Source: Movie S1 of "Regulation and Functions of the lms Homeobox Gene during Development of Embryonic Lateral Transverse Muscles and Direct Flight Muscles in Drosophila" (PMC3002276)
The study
The authors characterise a Drosophila homeobox gene, lms (CG13424). They make deletion alleles by imprecise excision of a P-element and ask what the gene does during embryonic and adult muscle development.

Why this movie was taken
It is part of the examination of adult flies lacking lms. The flies are homozygous for lms[S119], a deletion running from the P-element insertion site into the beginning of exon 2 and predicted to be a functional null; the line is semilethal, so these are surviving adults. They are kept in an open dish and filmed in ordinary colour video, with no fluorescent marker. Flies in this test could be touched to provoke a response; it is not stated when, or with what, this happens in the movie. A label in the opening frame reads "lms[S119] homozygous". Single view; no control flies are mentioned for this movie. Frame interval, playback speed and scale are not given.

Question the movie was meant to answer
How do adult flies homozygous for this allele hold their wings, move and behave when free in an open dish?

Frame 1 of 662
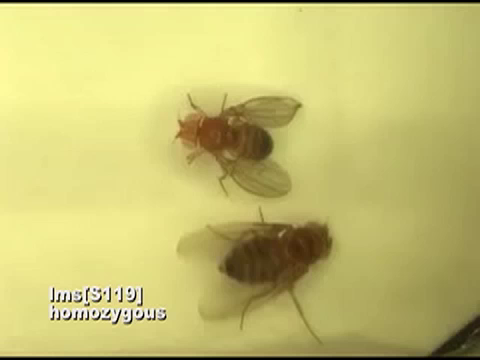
An adult fly's wing posture depends on the hinge, where small sclerites link the wing to the thorax, and on two sets of thoracic muscle. In wild-type Drosophila, the large indirect flight muscles power the wingbeat by deforming the thorax. The small direct flight muscles insert at the hinge, steer the stroke and fold the wings back over the abdomen at rest. Leg muscles drive walking separately. The movie asks which of these functions survive when the muscle-expressed homeobox gene lms is deleted.

Both homozygotes hold their wings open. In the fly seen squarely from above, the blades diverge to either side and leave the dorsal abdomen bare, where resting wings would normally overlap. The larger, more tilted fly also has separated wings, though theirs are blurred by focus or motion. The blades are full-sized with visible veins, so the wings formed and expanded; one has a dark, pinched tip, perhaps a fold or damage. This points to the hinge or its direct muscles rather than to wing growth, but a single frame cannot exclude a transient wing extension, and without controls the cause remains inferred. The legs are spread as if bearing weight; walking and flight remain untested.

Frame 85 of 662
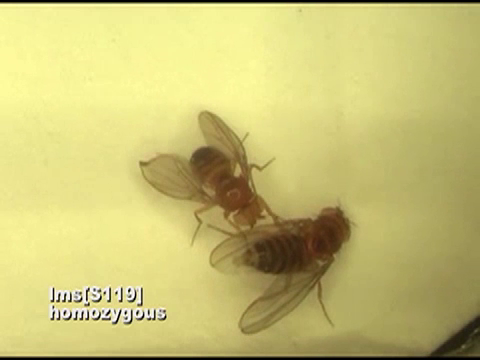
The smaller fly walks and steers while its wings stay open, so its leg motor system works even though the wings do not return to rest. It turns well over a right angle toward its neighbour, repositioning its legs as it goes, then brings its head against the larger fly's side. Its wings shift somewhat in angle but never close over the abdomen, and the larger fly's wings, now in focus, are also clearly apart. This weakens the idea of a momentary wing extension. Courtship song would also typically extend one wing at a time, whereas both are held out here. A hinge or direct-muscle defect remains the likelier, still inferred, cause.

The rounded, dark abdomen tip suggests the smaller fly is male, so the approach may be social or courtship investigation, though chance contact is possible. The larger fly largely holds its place but reaches a leg toward the newcomer, perhaps to fend it off. Neither fly attempts flight, so flight muscle function remains untested.

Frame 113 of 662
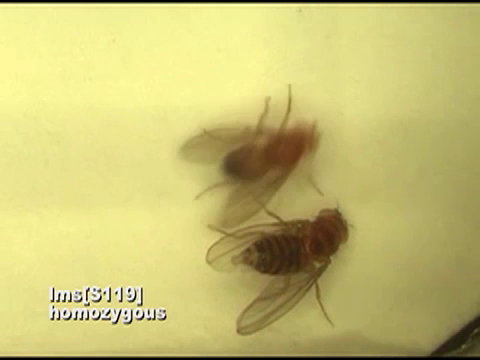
The smaller fly breaks off contact, backs away and turns, showing that its legs can coordinate both retreat and steering. It keeps its head at the larger fly's flank at first, then withdraws and pivots through roughly a right angle, ending beside its neighbour with its head directed away from the flank it had touched. The wings look less widely spread during the turn but never fold over the abdomen. The hinge therefore probably still allows some movement, though body tilt could change the apparent angle; what is missing is the return to the resting position.

The larger fly stays planted and extends a leg toward the other as it withdraws. Its tapered, banded abdomen suggests a female, so this may be fending off a male, but simple leg contact could also trigger the retreat. Its wings stay open while it is otherwise still, further evidence of a standing posture rather than a display. The smaller fly's final blur reflects movement or a raised body; its legs remain spread, with no clear take-off.

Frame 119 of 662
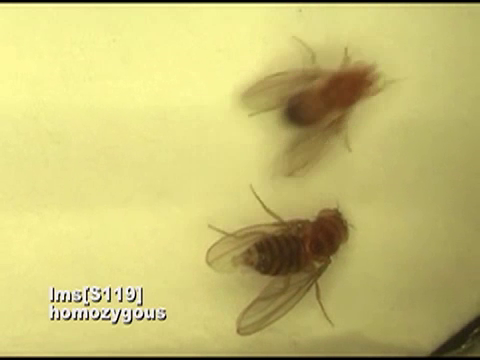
The smaller fly completes its retreat by walking forward and obliquely away, covering roughly a body length in six frames. Its legs swing to new positions as it goes, so the leg muscles and their motor circuits can sustain rapid, directed walking, though the gait itself cannot be resolved. Both wings travel with the thorax at a similar open angle and show no sweeping stroke, so this looks like walking rather than attempted flight. In wild-type flies the wings normally stay folded during walking. Here the open posture persists through approach, contact and departure, which fits a failure of wing folding better than a social display.

The larger fly's raised leg overlaps its neighbour's wing, appears to bend against it, then straightens as the wing pulls clear. This could be a defensive push or passive drag. The leg stays extended after separation while the rest of the body holds still, so any response to contact is local, with no chase or escape.

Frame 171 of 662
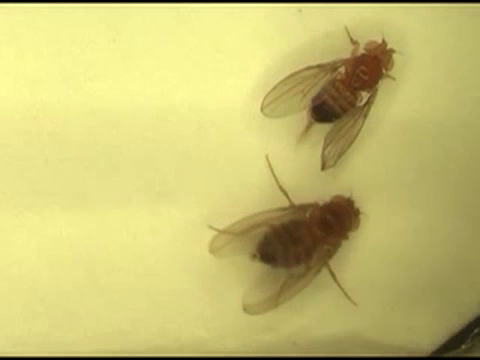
The smaller fly stops walking and probably begins grooming with its hind legs, a coordinated leg behaviour separate from locomotion. Its thorax hardly moves after it settles, then slender hind-leg segments appear together behind the abdomen and blur, as expected if they are rubbing each other or the abdomen tip. Briefly, the leading edge of one wing bulges and then smooths out, perhaps because a leg beneath pushed it. The wing stays open throughout. A walking fly might hold its wings out for balance or display, but this one keeps them apart when stationary and alone, which strengthens the case that the open position is its resting posture.

The larger fly swings its extended leg further forward and keeps it out although its neighbour is out of reach, so the fending-off reading in earlier notes is weaker. Its body then creeps forward, jerks backward by about a tenth of its length and returns within a few frames. It blurs alone while its neighbour stays sharp, so it probably rocks or tilts on its legs; nothing visible touches it. Its wings stay separated, and neither fly beats its wings.

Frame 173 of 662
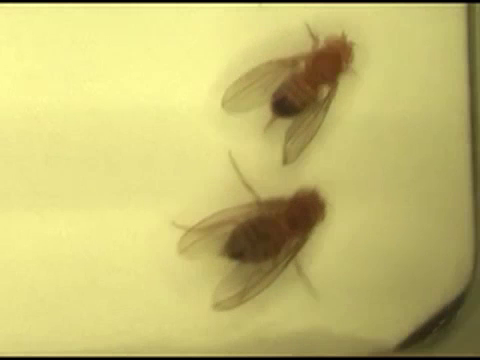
Neither fly visibly changes what it is doing over these two frames. Both flies and the dish corner shift together by nearly the same distance, so the view or the dish moved and neither animal walked. The flies keep their spacing, headings and leg positions, and the smaller one still holds its hind-leg segments together behind the abdomen, though a rubbing movement cannot be made out here.

The wings of both flies keep their open angle, with no closing and no beat. If the dish itself was moved, neither fly startled within this very short window, but a camera shift would give no stimulus, so this says nothing about their responsiveness. Both flies soften together here, whereas the larger fly's earlier blur affected it alone, so that earlier blur can still be read as the animal tilting or rising on its legs. The wing-folding interpretation stands, neither strengthened nor weakened.

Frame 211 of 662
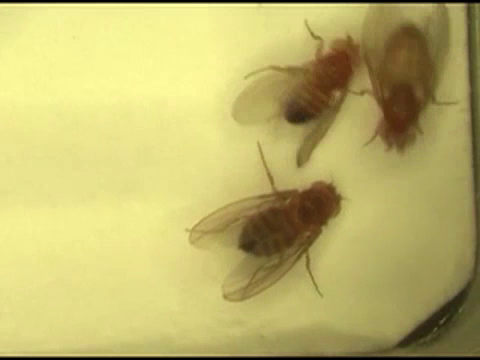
A third fly arrives fast at the head of the smaller fly, which breaks off its probable grooming. Until then the smaller fly stands still with its hind legs together behind the abdomen. Once the newcomer is alongside, the hind legs are no longer held there, another leg extends out over the wing, and the body and wings tilt. Mechanosensory contact probably triggers this bracing or defensive posture, though sight of the newcomer could contribute. The response engages the legs and shows no wing closure or take-off. The newcomer is too blurred on entry to separate a run from a hop, so its flight ability stays unknown.

The newcomer's wings also lie apart, along either side of a bare, pale abdomen, so a third animal shows the posture, at a narrower angle. The larger fly stays in place while its wings shift slightly and a hind leg shows at different points beyond the wing margins, perhaps grooming and pushing the blades from below; they never fold.

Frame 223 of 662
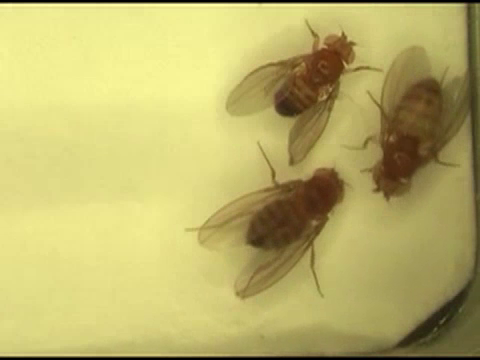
The newcomer slows from its rush to a walk and passes the smaller fly, so its legs also support controlled, steered locomotion. It advances about two-fifths of a body length, stepping its legs, and turns away from the dish wall until its head lies near the larger fly's. Its wings stay apart; the wall-side blade now angles further out, but the turn or contact with the wall could account for that, so it need not be active opening.

The smaller fly recovers its stance without fleeing. It draws in the leg held over its wing, levels its body, and keeps legs extended toward the newcomer, apparently touching its side, until the gap widens. Leg touch receptors probably help drive this bracing or fending. Its wing turns from edge-on to flat as the body levels, so the earlier wing tilt was probably mostly body roll. Even after this close contact, the wings neither fold nor beat. The larger fly holds its place, wings open.

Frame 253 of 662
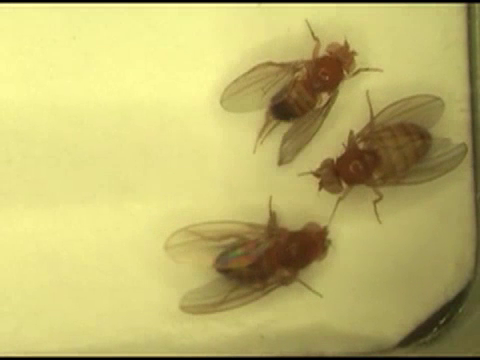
The newcomer confronts the larger fly head-on, and the larger fly yields in two steps. As the newcomer's head comes almost to touch it, the larger fly jerks backward by about a quarter of its body length, its long-held leg still out. The newcomer keeps walking until their heads overlap. The larger fly then pivots aside and only later draws in that leg, while the newcomer stops and reaches a foreleg to its head. Foreleg tarsi carry touch and taste receptors, so this is probably sensory sampling or fencing. The first recoil could be triggered by sight or light touch, the later turn probably by contact; both show that the larger fly too has working, responsive legs.

A sharp-edged iridescent patch brightens on the larger fly's abdomen as it turns. Its edges cut across the abdominal bands, so it may be thin-film colour from a wing's rear margin lying over the dark cuticle, though reflection from the cuticle itself is possible. The blades still lie to either side, so any overlap is partial. The newcomer's wall-side wing settles closer to its body away from the wall, supporting wall contact or turning as the earlier cause.

The smaller fly again extends its hind legs together behind its abdomen, probably resuming grooming. No fly beats its wings.

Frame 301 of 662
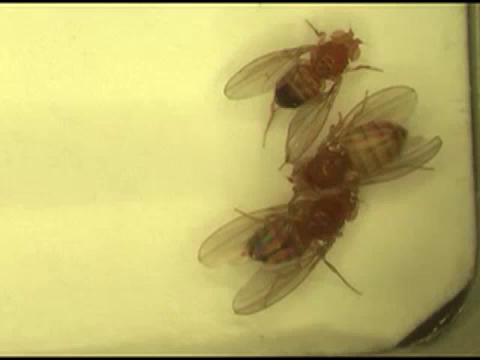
The larger fly switches from yielding to engaging, so its earlier retreat was a brief reaction rather than weakness. It extends a leg until the tip reaches the newcomer's head; the newcomer draws back and turns slightly, consistent with a touch-driven withdrawal. The larger fly then steps forward and pivots toward it, and the newcomer returns. The leg reaches out again, but the two end pressed together, heads and thoraxes overlapping. This is probably mutual probing or fending, though crowding could also produce it; neither fly shows a clear lunge or mounting attempt.

Through pushing, stepping and turning, both keep their wings apart without beating them. The iridescence on the larger fly's abdomen fades and returns as it turns, while both blades lie to the sides, and a trace appears on the newcomer's abdomen. The changing viewing angle explains this whether the colour comes from a thin rear wing margin or from the cuticle, so it cannot be counted as wing closing.

The smaller fly stays put, its hind legs shifting in probable grooming, even with the newcomer's head near its wing tip.

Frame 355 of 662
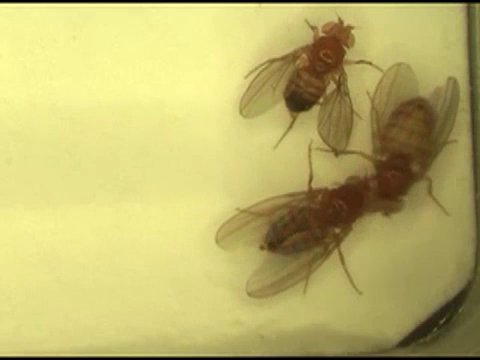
The newcomer now gives ground and the larger fly follows, so their contact becomes a head-on exchange rather than mere crowding. They first stay pressed together; then the newcomer draws back until a gap opens between the heads, with its forelegs bent toward its neighbour. It then pivots and backs toward the dish wall, while the larger fly turns and steps forward until their heads overlap again. Leg and head touch receptors probably drive this advance and withdrawal, which resembles mutual fencing, though it shows no clear lunge, mounting or escape. Their wings stay apart without beating, even as the newcomer retreats.

The smaller fly turns slightly on the spot, its hind legs still shifting. Its nearer wing, against which the newcomer had been moving, swings somewhat further from its abdomen while the other turns roughly with the body. Contact probably pushed or dragged that blade, so the hinge is movable, but this does not demonstrate active steering by direct flight muscles. The wing is still out at the end, but the backing newcomer keeps a leg stretched to its tip, so it has not yet been released.

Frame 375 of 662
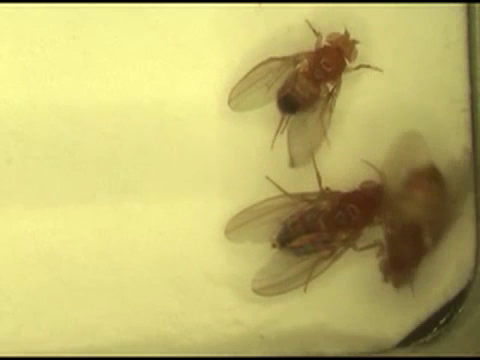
The newcomer ends the head-on exchange by walking past its opponent. It steps forward along the dish wall until the larger fly's head lies against its flank. Its abdomen then blurs abruptly while its neighbours stay sharp, so it has probably raised or tilted its hind body, though fast movement could contribute. This could be bracing or climbing against contact: the larger fly holds its ground and brings a bent leg toward the newcomer's thorax. The newcomer travels little once blurred, so this is not evidence of flight.

The smaller fly's nearer wing swings quickly back toward its abdomen just as the newcomer's leg leaves the blade tip, then settles alongside without covering the back. Release and elastic recoil at the hinge probably explain the swing, although active muscle pull is possible. The paired hind legs continue their probable grooming.

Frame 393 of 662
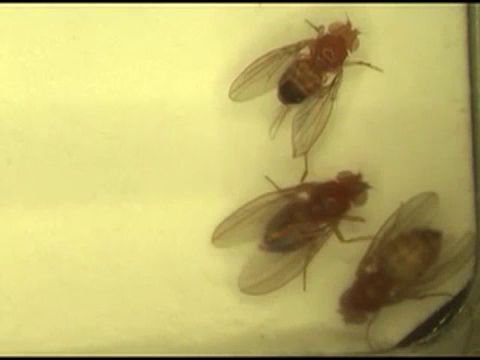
The newcomer gets past its opponent by walking, and the larger fly gives way only after the squeeze. The newcomer slides forward between the larger fly's flank and the dish wall, its abdomen coming back into focus as a leg extends toward the wall. That supports the idea that it had been tilted or climbing, not taking off. After a brief pause with the bodies overlapping, the larger fly blurs and shifts quickly backward, opening a gap. It then straightens a leg until the tip reaches the newcomer's wing. Touch probably drives this recoil and fending, so the legs respond quickly.

The newcomer's wings stay on either side of its bare abdomen, and no fly beats or folds its wings even under this crowding.

The smaller fly's hind legs blur just before its nearer wing changes from broad to narrow and distinctly veined. A grooming leg probably twisted the blade, suggesting a hinge that moves passively, although active rotation cannot be excluded.

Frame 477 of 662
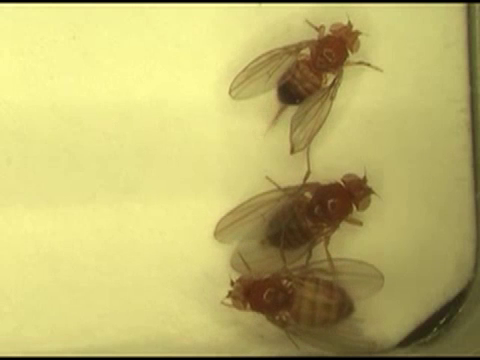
The newcomer turns away from the dish wall, walks in beside the larger fly until the two lie nearly head to tail, then stops. Most of this travel comes early; afterward its body barely moves while its neighbour's legs keep working. The larger fly stays put and repeatedly repositions bent and straightened legs against the newcomer's flank and across its near wing. This is probably touch-driven fending or bracing, with sustained leg control, though the legs may also just be finding footholds in a crowded space.

The newcomer's front end overlaps the larger fly's near wing, and that blade ends up closer to the abdomen than before. Body pressure probably pushed it there, again suggesting a hinge that yields passively. Even so, neither fly completes wing closure, beats its wings or takes off, and the newcomer's blades remain beside its bare abdomen after it stops.

The smaller fly holds its stance while its hind legs keep shifting and blurring in probable grooming, its wings still apart.

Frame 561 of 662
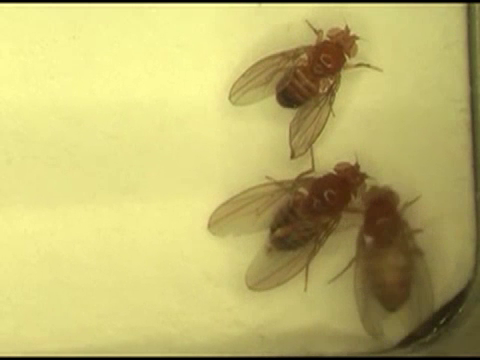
The newcomer leaves the head-to-tail contact by backing and pivoting, which again shows that its legs can steer in tight spaces. It first eases away with a foreleg stretched ahead, perhaps probing. It then turns quickly through roughly 80 degrees, brushing its head along the larger fly's flank, and ends with the two heads side by side and the bodies still more than 50 degrees apart. Its final blur suggests a raised body. Its wings trail at a narrower angle but leave most of the back bare, so folding is still incomplete.

The larger fly turns slightly and extends legs toward the newcomer, probably in touch-driven bracing. Its near wing stays close after the newcomer's front end clears it, then swings outward only during the later turn. Immediate elastic recoil is therefore a poor explanation here; a leg push, body rotation or active hinge movement could account for it.

The smaller fly withdraws its paired hind legs from behind the abdomen, apparently pausing its probable grooming, yet its wings stay apart. No fly beats its wings.

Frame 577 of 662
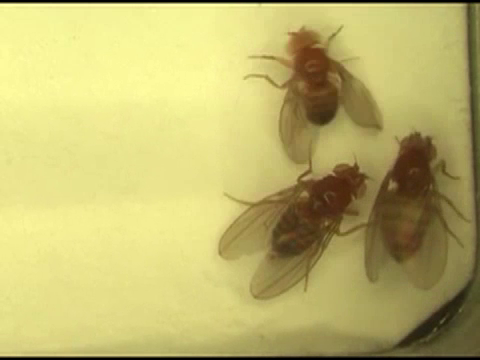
The newcomer walks forward between the larger fly and the dish wall by about half a body length, and the smaller fly then ends its long stationary bout with a quick pivot. The smaller fly barely moves until the newcomer is clear of its neighbour's head, then turns through roughly 50 to 60 degrees, its legs replanted and its head now away from the advancing fly. Sight of the newcomer probably prompts this avoidance, but the larger fly's leg lies at its wing tip, so touch could also be the trigger. No touching instrument is visible.

The larger fly holds its ground, a leg reaching the newcomer's wing as it passes. Its far wing blurs while a leg sweeps across it, then settles closer to the abdomen, so the leg probably pushed the blade, though active hinge movement is possible.

The smaller fly's wings turn with its thorax and stay apart, leaving the abdomen bare. No fly folds or beats its wings, even during this fast turn.

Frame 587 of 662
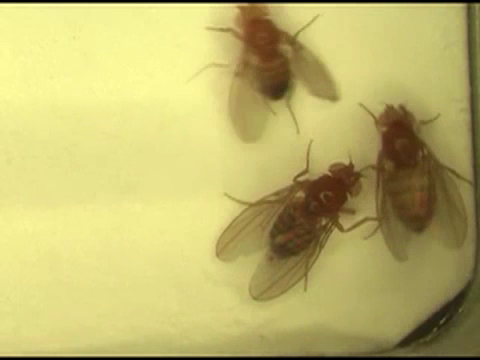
The smaller fly extends its avoidance turn into a walk away from the group, covering about half a body length until its head nears the edge of the view. It first holds still, then pulls its wing clear of the larger fly's raised leg. That leg barely moves during or after separation, so an active push is unlikely, although passive touch or sight of the newcomer could still prompt departure. Hind legs now trail behind the abdomen, probably as part of stepping rather than grooming. Mid-walk its wings look narrower and closer while the body blurs and twists, then spread again as it straightens; body roll or slight hinge movement could explain this, but neither blade folds.

The newcomer steps a short way forward and turns slightly from the dish wall toward the departing fly, which may be tracking or simply steering. One of its legs reaches from its thorax to beside the larger fly's head, probably a supporting leg that also makes contact. The larger fly stays planted with a leg still on the newcomer's wing, probably touch-driven bracing. All three keep their wings apart, with no beating or take-off even during departure.

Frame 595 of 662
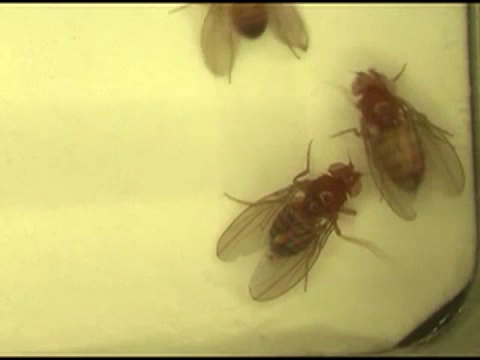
The smaller fly keeps walking away in a stop-and-go pattern. Its hind feet stay planted while the body creeps forward over them, then it surges quickly until only its abdomen and open wings remain in view. This is the stance-then-step cycle of working leg muscles. Nothing touches it at the surge, so the departure is probably self-driven or visually prompted.

The newcomer steps forward by about a third of its body length and turns further from the dish wall, swinging its legs forward and gradually aligning with the departing fly. The leg it had beside the larger fly's head lifts away with it. Continued turning makes tracking somewhat more plausible, but open space ahead could also guide it.

The larger fly holds its ground; the leg that had reached its neighbour's wing straightens and its tip blurs as the wing pulls away.

No fly folds its wings over its back, beats them or takes off.

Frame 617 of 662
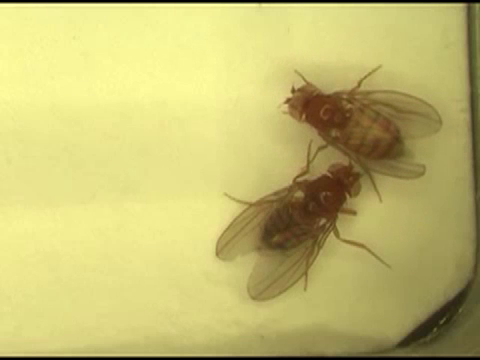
The newcomer keeps steering as it walks, stepping forward and rotating by roughly 40 degrees in short pivots around the larger fly's head. Its legs lift and replant in turn, so legs on the two sides are still coordinated for turning. The smaller fly walks out of view early, yet the newcomer continues to turn and finally heads well to one side of the exit point. This weakens the earlier tracking idea; self-driven turning or avoiding its neighbour is at least as likely.

The larger fly sets down its blurred leg and stays planted, even with the newcomer's legs passing close to its head and foreleg. Near the end its abdomen shifts sideways or lifts while its thorax and wings barely move, so it can probably flex its abdomen independently of its wing posture.

The newcomer's blades swing round with its thorax, still on either side of a bare abdomen. Neither remaining fly folds its wings, beats them or takes off.

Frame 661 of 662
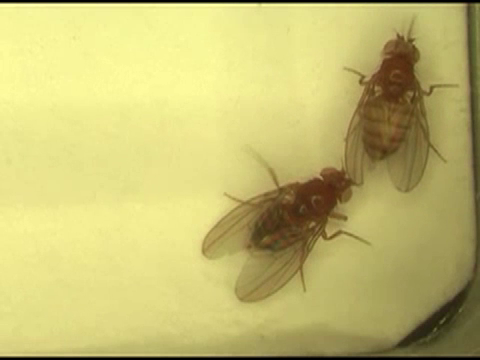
The newcomer turns away from the larger fly's head and walks clear, another sign that its legs can steer, propel and then halt the body. It rotates through roughly 70 degrees, steps forward alongside the dish wall and stops with its legs spread. During the turn its wing tips draw closer together, but the gap opens again as it stops, so this shows no lasting closing; body tilt or slight hinge movement could explain it. One wing tip ends against the larger fly's head, which may hold that blade out, and the two blades do not meet over the back.

The larger fly edges backward by about a tenth of its length, replants a leg, and repeatedly swings another through the air, probably fending or searching for a foothold.

The movie therefore ends with walking and contact responses intact but wings still held out. This fits defective wing folding, probably at the direct muscles or hinge, though muscle anatomy and controls are not shown. Without a clear wingbeat or take-off attempt, flight ability remains untested.

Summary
In wild-type flies, direct flight muscles at the wing hinge fold the blades over the back, indirect flight muscles power the beat, and leg muscles drive walking separately. In these lms[S119] homozygotes, legs and wings part company. Both starting flies stand with full-sized wings held apart (frame 1). The smaller fly walks up to its neighbour, touches it and retreats (frames 1–119), then stands with its hind legs together, probably grooming (from about 155). A third fly with separated wings arrives by 211. The larger fly jerks back as it approaches (by 229), then meets it head-on (237–355). The newcomer squeezes past along the wall (375–393), lies nearly head to tail with it (477) and backs out (561). The smaller fly pivots and walks out of view (577–601). The newcomer turns, walks clear and stops with its wings still apart (661). Legs step, brace, fend and probably groom throughout, but no wing is seen to fold fully or beat. Real times are unknown.

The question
The movie answers the posture part clearly for these three flies: they hold their wings out to the sides with most of the back uncovered while standing (1, 173, 661), walking (119, 595) and in contact (355, 477). The larger fly's rear wing margins may overlie part of its abdomen at times (253, 301), but the blades never close. The angle varies between flies and is narrowest in the newcomer. Movement is partly answered. Walking, turning, backing and responses to other flies look effective (253, 393, 577), but subtle deficits cannot be judged without controls. No take-off attempt or wingbeat is seen, and no touching instrument is visible, so flight ability and response to a deliberate touch remain open. A defect in direct flight muscles or hinge is a reasonable inference, since among adult flight-muscle precursors lms expression is restricted to those of the direct flight muscles (PMC7534622), but the movie shows neither structure.

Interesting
1. Wing spread differs between flies: the wing tips lie roughly 0.85 of a body length apart in the smaller fly, 0.5–0.7 in the larger and 0.35–0.5 in the newcomer, whose brief narrowing during its last turn does not last (617–661). The difference between flies is fairly certain; its cause is not. Partial muscle function, sex, age or body tilt could contribute. Angles could be measured in many flies of both sexes beside controls and revertants, then the same flies' direct flight muscles stained.

2. Blades shift when legs or neighbours press on them, and one swings back as contact ends (355–375). The hinge may be mobile but lack folding pull. Confidence is moderate, since an outward swing after contact (561) did not fit simple recoil. Pushing wings closed in anaesthetised flies, and stimulating hinge muscles in mutants and controls, would separate a stiff hinge from weak or missing muscle pull.

3. The smaller fly keeps its hind legs together behind its abdomen through much of the movie (171–477). This might be ordinary grooming, or a response to abnormal wing or hinge sensation. Confidence is low, with one fly and no control. Blind scoring of grooming in isolated mutants, controls and control flies with wings fixed open would test it.

